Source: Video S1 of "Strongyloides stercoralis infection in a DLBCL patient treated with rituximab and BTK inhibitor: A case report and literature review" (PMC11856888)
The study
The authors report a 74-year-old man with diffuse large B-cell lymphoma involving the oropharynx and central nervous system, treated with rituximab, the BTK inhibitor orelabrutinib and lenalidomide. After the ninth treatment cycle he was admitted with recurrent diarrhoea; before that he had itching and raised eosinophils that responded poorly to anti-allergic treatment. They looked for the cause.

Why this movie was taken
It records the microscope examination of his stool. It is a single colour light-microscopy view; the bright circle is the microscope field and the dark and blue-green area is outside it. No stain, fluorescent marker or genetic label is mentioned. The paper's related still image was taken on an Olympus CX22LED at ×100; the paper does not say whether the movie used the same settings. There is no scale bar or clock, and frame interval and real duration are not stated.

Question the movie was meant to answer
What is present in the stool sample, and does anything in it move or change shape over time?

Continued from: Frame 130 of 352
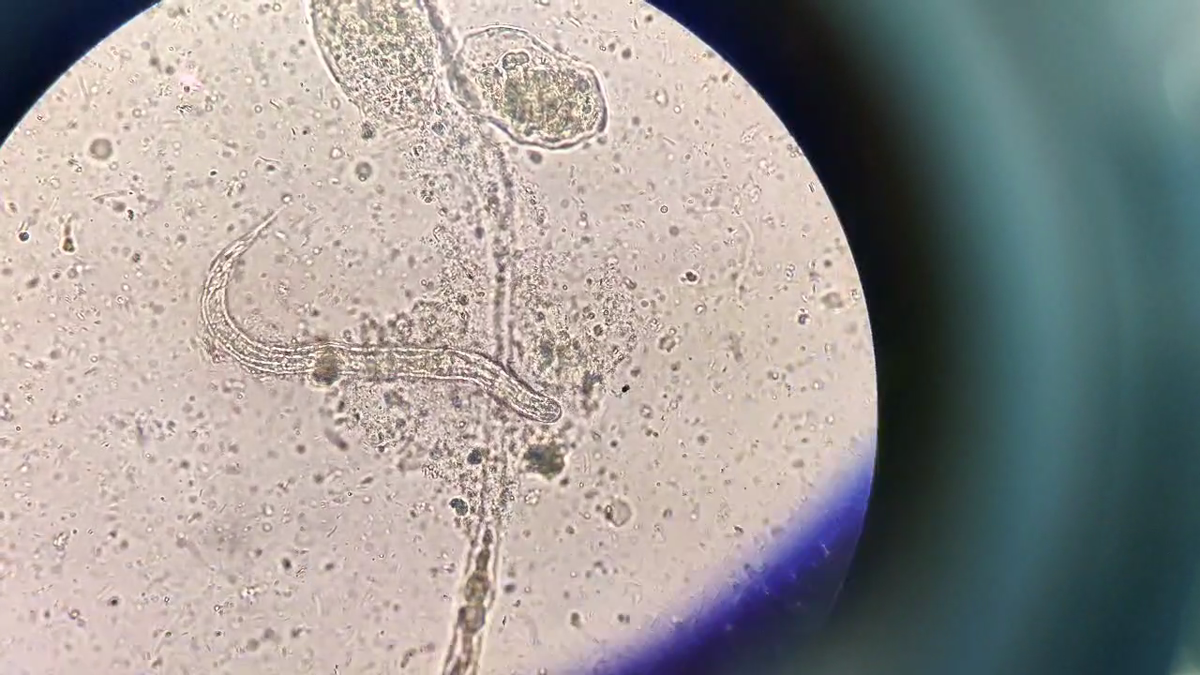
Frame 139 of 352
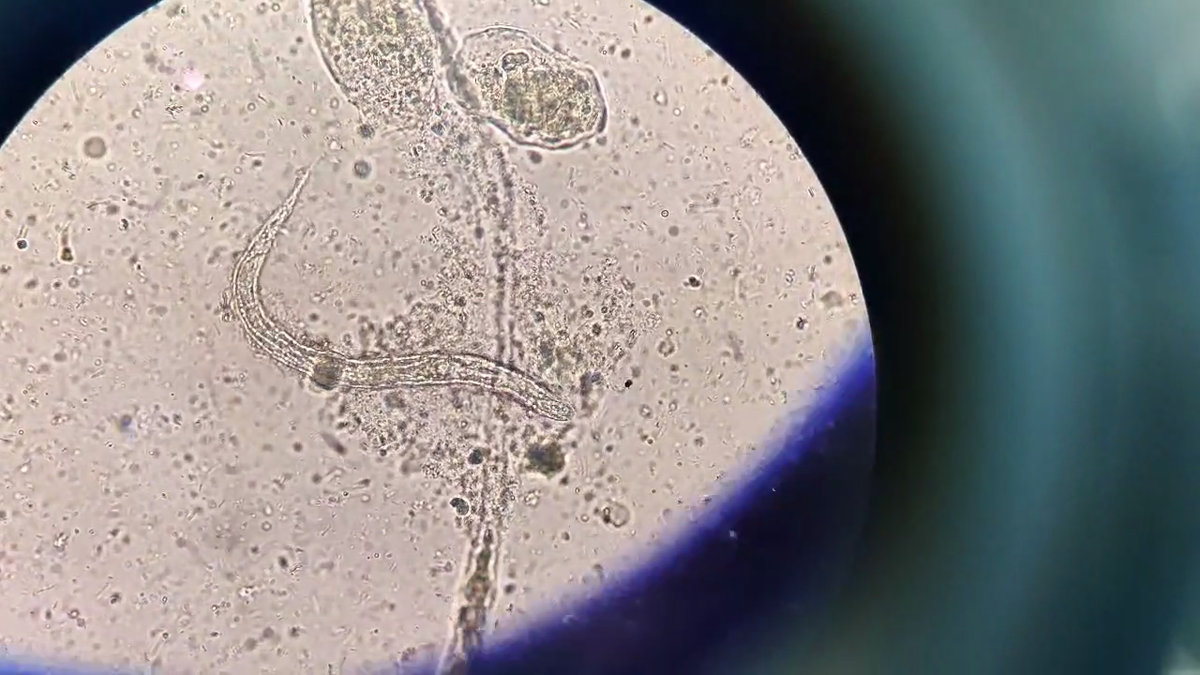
The larva now begins to uncurl its rear hook. Its tail, which had been swinging inward over the rear bend, lifts away and points more nearly upright as the bend widens into a gentler curve. The rear bend shifts slightly headward, most clearly midway through the interval. The stretch ahead of it now slants toward the mid-body, and the probable head levels a little further and gains a small distance past the strand. The sacs and particles stay put.

Probably the longitudinal muscle on the inner side of the hook is relaxing, letting the pressurised body cavity and elastic cuticle straighten the worm, perhaps helped by contraction of the outer side. The remaining curve seems to lie slightly nearer the tail, which fits a wave passing backward, but simple relaxation of one bend would look similar. Head and rear shifting forward together again hints at slight net progress, though it is still too little to call crawling.

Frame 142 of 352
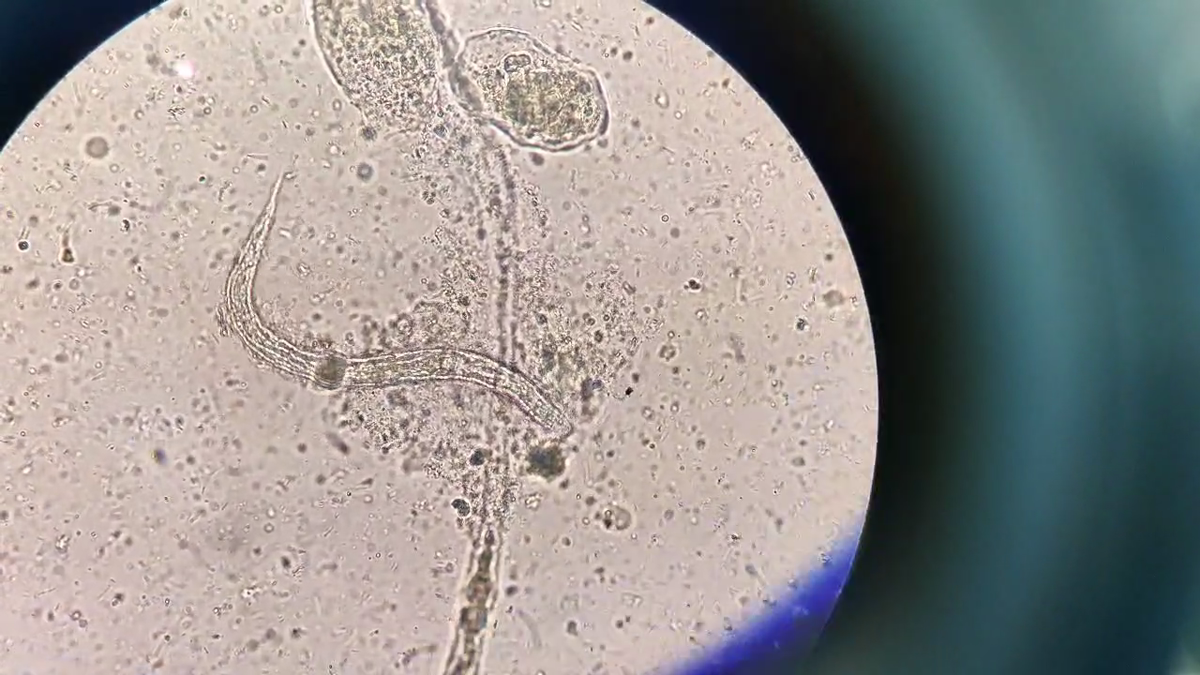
The larva keeps uncurling its rear hook while its probable head turns back down. Its tail continues to swing outward and now stands closer to upright, opening the rear curve further. At the other end, the head, which had been levelling, dips again toward the dark particle and narrows the gap, so the front arch steepens. The sacs, strand and particle hold almost still, so both ends are moving under the worm's own power.

Probably the inner-side longitudinal muscle of the hook is still relaxing, while the muscle on the lower side behind the head shortens again. Front and rear therefore change bend in opposite senses, as in nematode undulation, but the head is repeating an earlier swing. That looks more like flexing in place. The rear bend also slips slightly back, away from the head, which weakens my earlier hint of net forward progress. No new anatomy resolves the species.

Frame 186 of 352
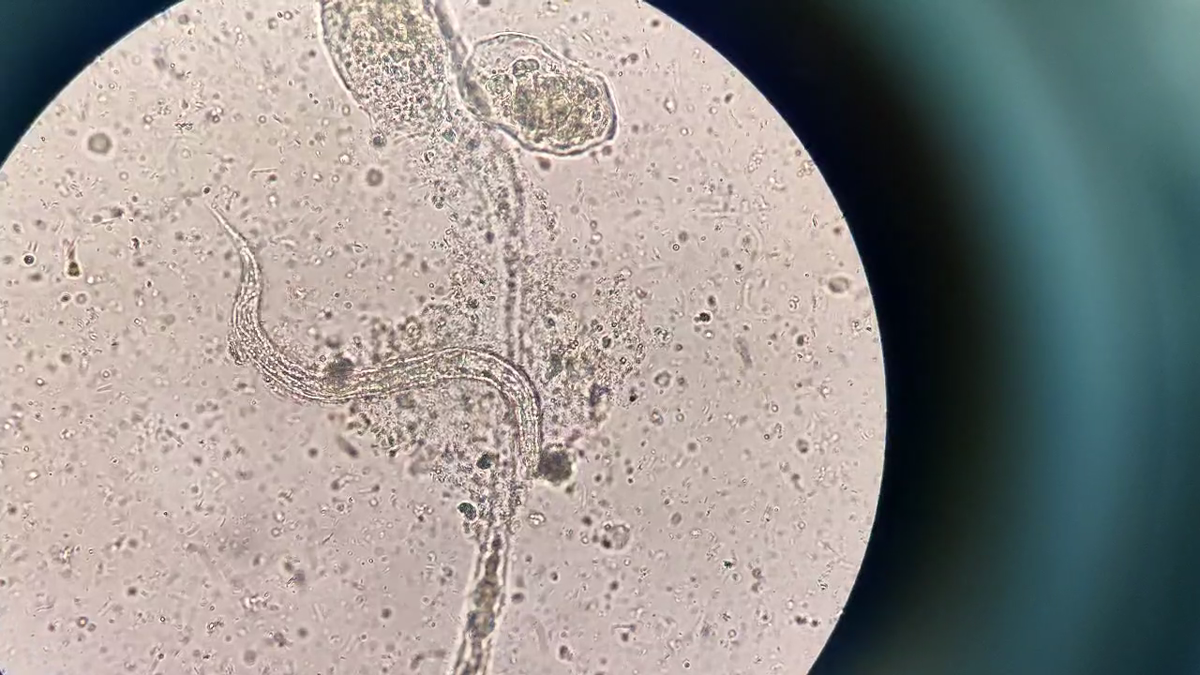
The larva curls its front half into a tight hook and adds an opposite bend at the tail, so its body now carries three alternating curves. The probable head turns downward early, until the front points almost straight down beside the dark particle, then stays close to that posture. The tail first sweeps outward, swings partly back toward upright, then outward again, ending with its tip curved away from the mid-body. Partway through it turns dark and beaded and then fades, probably tilting out of the focal plane, and later streaks as if moving fast. The mid-body meanwhile sinks past the small dark body, leaving it at the larva's upper edge.

Longitudinal muscle on the inner side of the front arch is probably holding its contraction while the muscles in the tail alternate sides, so head and tail need not move in step. The rear bend now lies nearer the mid-body, with the new curve behind it, which weakens my case for a wave passing tailward. The head appears to meet the particle, but does not visibly displace it, and the worm gains no clear ground.

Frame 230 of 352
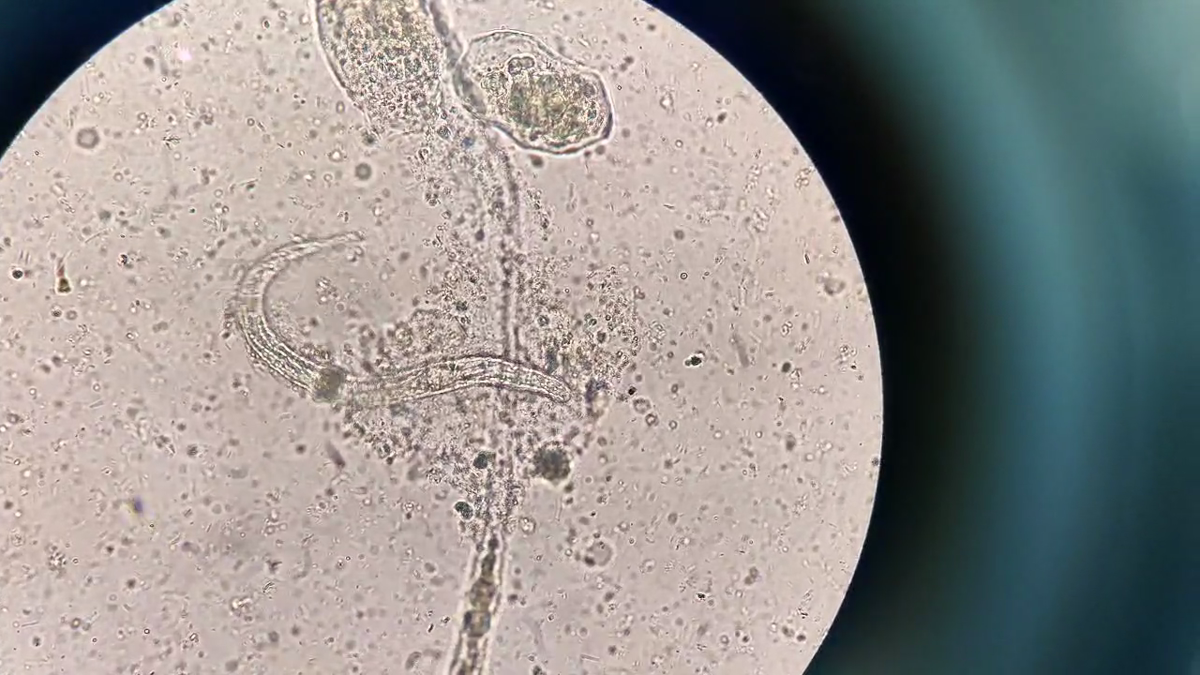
The larva unrolls its front hook and curls its tail back inward, trading three alternating curves for a broad rear hook and a shallow front arch. The tail first eases from outward toward upright while the probable head still points down beside the dark particle. The head then lifts quickly to nearly level, and only afterwards does the tail complete its sweep over the rear bend, with its tip pointing toward the strand. The large particle holds still, but the small dark body touching the rear shifts by about half a body width as the worm slides across it, so the worm probably pushes or drags it.

Probably the inner side of the front arch relaxes, and the inner-side longitudinal muscle of the rear bend then shortens into the tail. The outward tail curve has vanished and the bend ahead of it has spread tailward; with the head finishing before the tail, this again modestly favours a backward-travelling wave. Yet head and tail are returning to a posture much like an earlier one, with no clear advance, so this is repeated flexing in place. Such reversible bending confirms a viable larva, not its species.

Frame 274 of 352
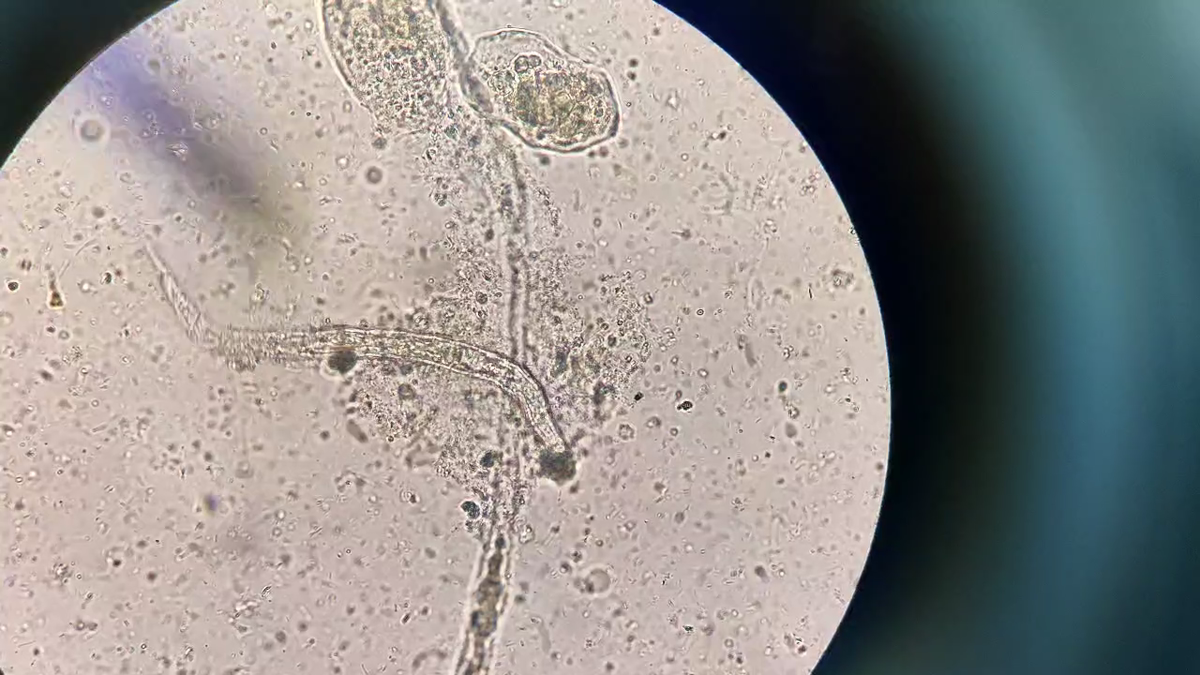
The larva reverses its last posture: it opens the rear hook and bends its probable head down again. The tail swings first and fastest, from over the rear bend to upright, then pauses before leaning outward. The head dips more gradually until it meets the dark particle, leaving a steep arch behind it and a flatter mid-body running back to a sharp rear corner.

The inner-side longitudinal muscle of the hook is probably relaxing while the inner side of the front arch shortens again. Head and tail are repeating the combination seen before the last reversal, so the animal can still drive alternating contractions, though without clear net travel. The large particle stays put at contact, but the small dark body beside the rear rises by about half a body width while other debris does not follow. The larva rises farther still and slides across it, from overlapping it to lying along its upper side, which suggests a passing push or drag rather than attachment. The tail blurs and clears again within a few frames, more like quick flicks than a lasting tilt, and no anatomy resolves the species.

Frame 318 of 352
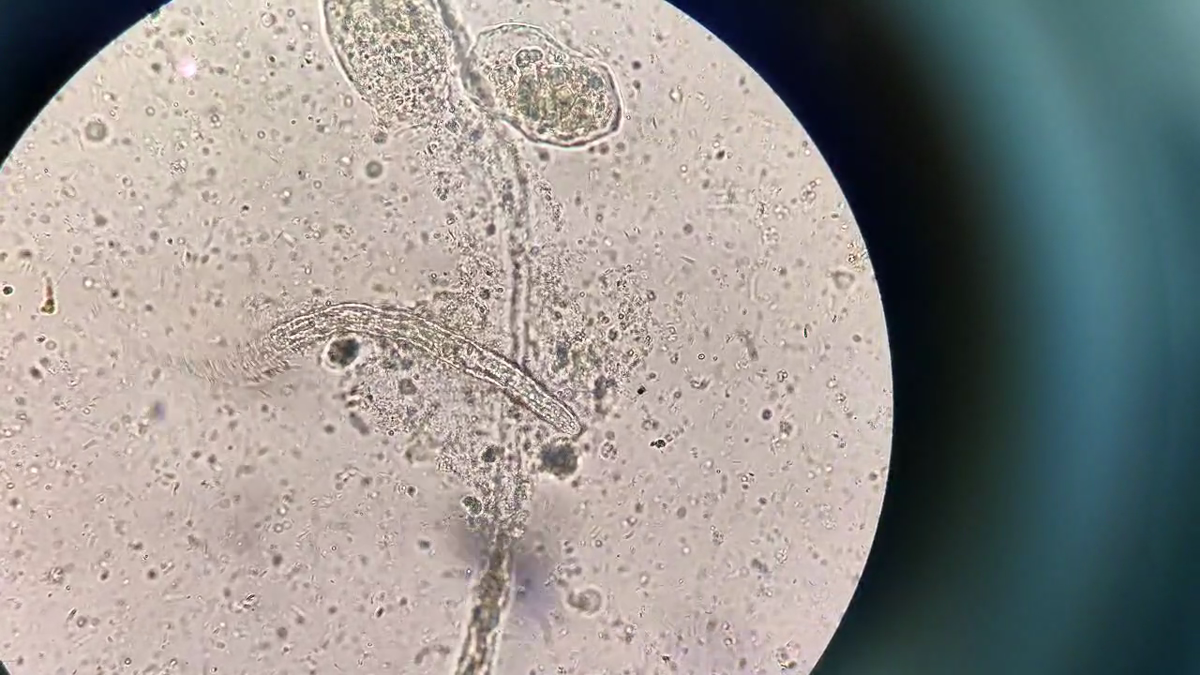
The larva sends its arch back toward the tail, giving the clearest sign yet of an undulation travelling along its body. At first the tail leans farther outward, then partly lifts again, while the arch stays close behind the probable head. The head then straightens and lifts off the dark particle as the mid-body humps up, so that the sharpest part of the arch moves from the front third to nearly the middle of the body. The upward-opening curve behind it shifts closer to the tail, and the tail drops quickly until it streams out almost level behind the worm.

Probably longitudinal muscle on the underside of the arch is shortening progressively farther back while the front muscles relax. Arch and rear curve shift tailward in the same interval, as in nematode undulation. The head gains only slight ground, so little of this becomes travel. The small dark body stays nearly in place as the larva rises off it, whereas the tuft of debris on the rear cuticle rides along, so the worm does not carry the dark body. The tail blurs at the end while nearby debris stays sharp, so rapid motion is likelier than defocus, though tilt may contribute.

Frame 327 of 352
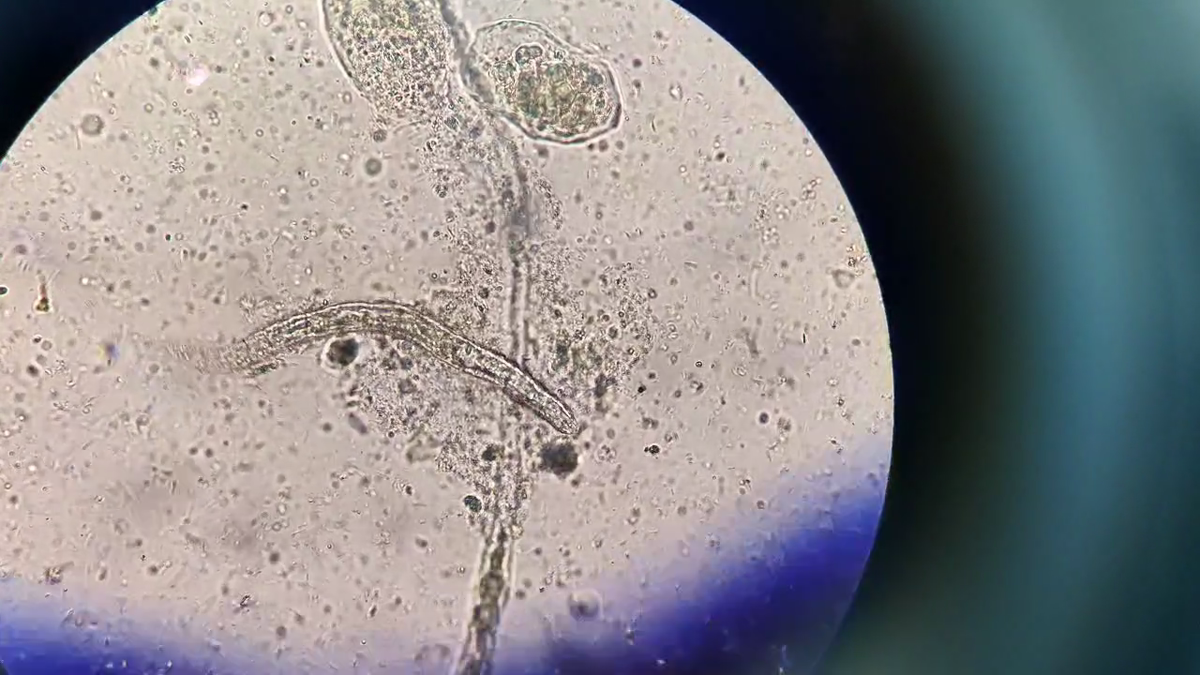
The larva holds its broad arch while its tail makes a quick beat behind it. Its probable head stays just above the dark particle, and the peak of the arch remains near the middle of the body. The fine tail, nearly level at first, lifts so that the shallow counter-curve behind the arch deepens. It then drops back and blurs while nearby debris stays sharp, so it is probably moving too fast to be captured clearly, though some tilt out of focus is possible.

The counter-curve behind the arch has therefore persisted at the tail. Probably the longitudinal muscle on the inner side of the arch keeps its tension while muscles near the tail shorten alternately on the two sides, leaving a low S. That arrangement suits undulation, but the arch does not visibly travel farther back and the head gains no ground. The wave that reached the mid-body may have paused there, with the tail bending partly on its own.

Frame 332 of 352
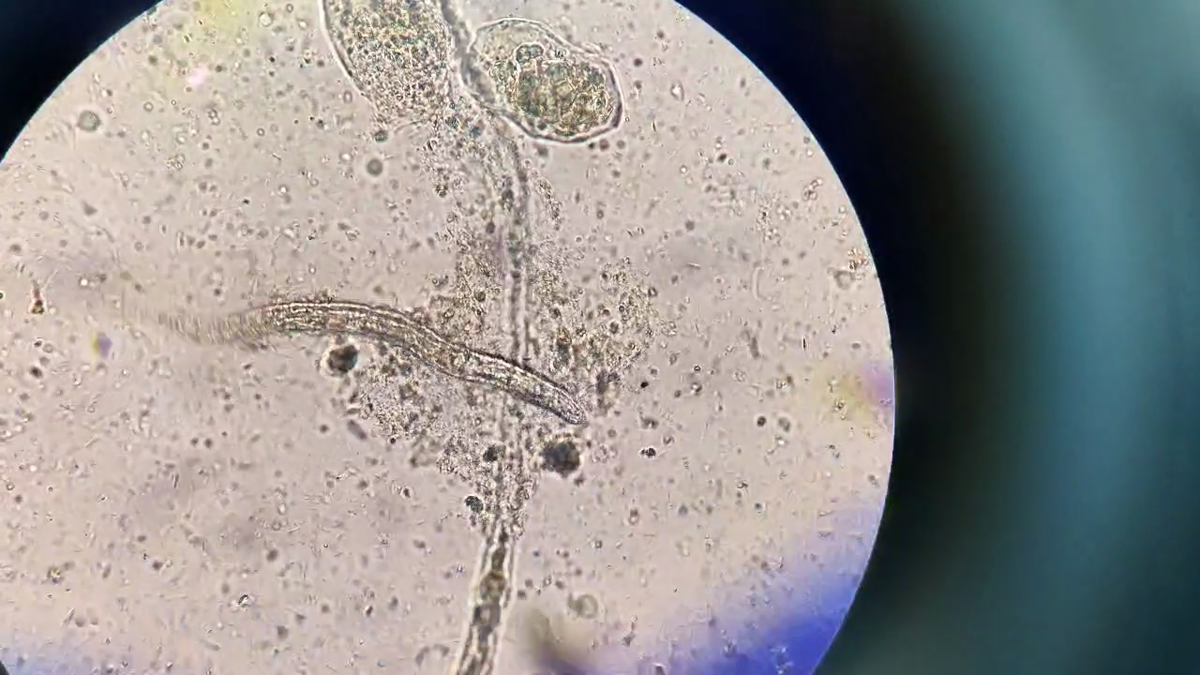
The larva begins to straighten, lowering its arch as its rear lifts. The tail first comes into clear view, stretched out behind with its fine point turned slightly upward. Then the rear body rises quickly and the arch becomes a gentle slope whose highest part lies nearer the tail. The probable head levels a little and moves slightly farther from the dark particle, which stays put.

Probably the longitudinal muscle on the underside of the arch is relaxing while its opposite side takes up tension, helped by the elastic cuticle and pressurised body cavity. The arch's sharpest part stays near the middle of the body and simply weakens to about half its earlier curvature, so the shift of its highest point reflects the rear being lifted rather than a bend passing backward. This is relaxation in place more than a travelling wave. The head's slight movement is too small to count as crawling. The tail blurs just as the rear lifts, which favours fast motion over focal tilt.

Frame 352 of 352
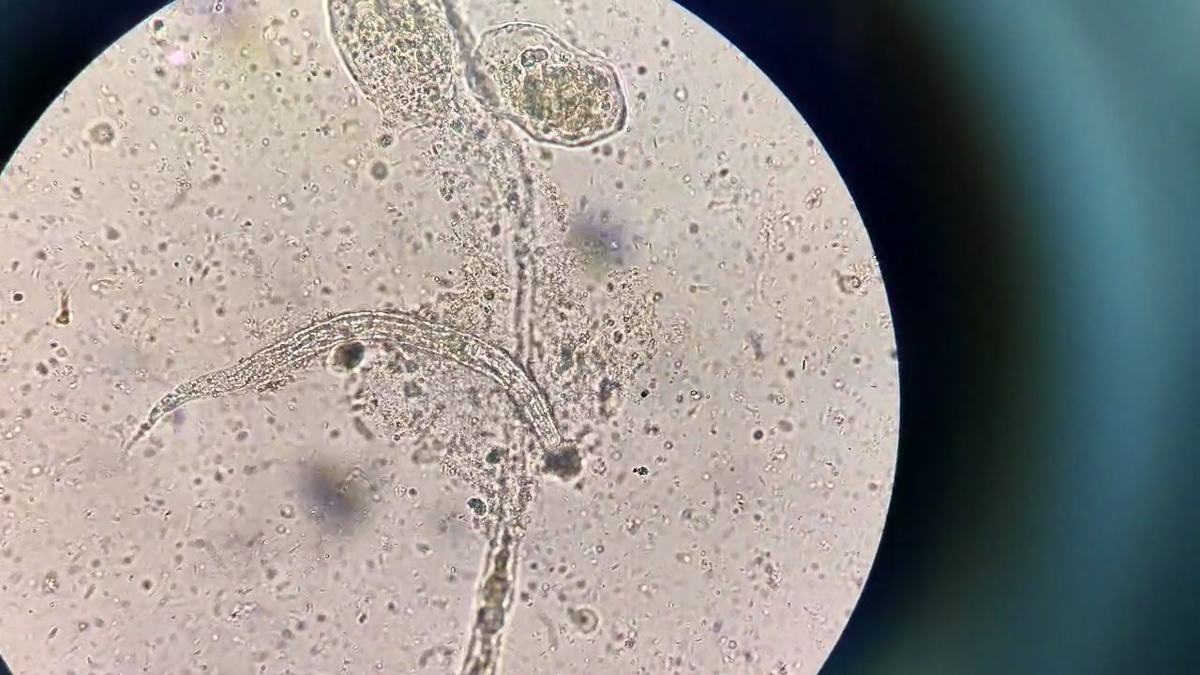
The larva bends from head to tail after first flicking its tail up. The tail sweeps steeply upward while the body ahead of it straightens. The probable head then dips and meets the dark particle while the tail still points the opposite way. The front arch steepens and spreads back to about two-fifths of the body, and only afterwards does the tail level out and sweep quickly down to the same side as the head. The shallow S becomes one broad arch along nearly the whole worm.

Probably longitudinal muscle on the inner side of the arch shortens at the front first and then farther back, while the opposite side relaxes in the same order. The head-first timing fits a backward-travelling wave, but the stretch ahead of the tail stays nearly straight as the tail turns down, so separately timed head and tail bends fit at least as well. The particle stays put and the head gains no ground, so the animal still flexes without clear travel.

The movie therefore shows a viable, coordinated nematode larva. With the patient's eosinophilia and weakened immunity, Strongyloides is the leading suspicion, and the paler front stretch, ending about 27% of the way back, fits the short oesophagus of a first-stage larva rather than the longer one of a filariform larva [PMC11784425]. The mouth cavity and genital primordium remain unresolved, so neither this nor motility can confirm the species.

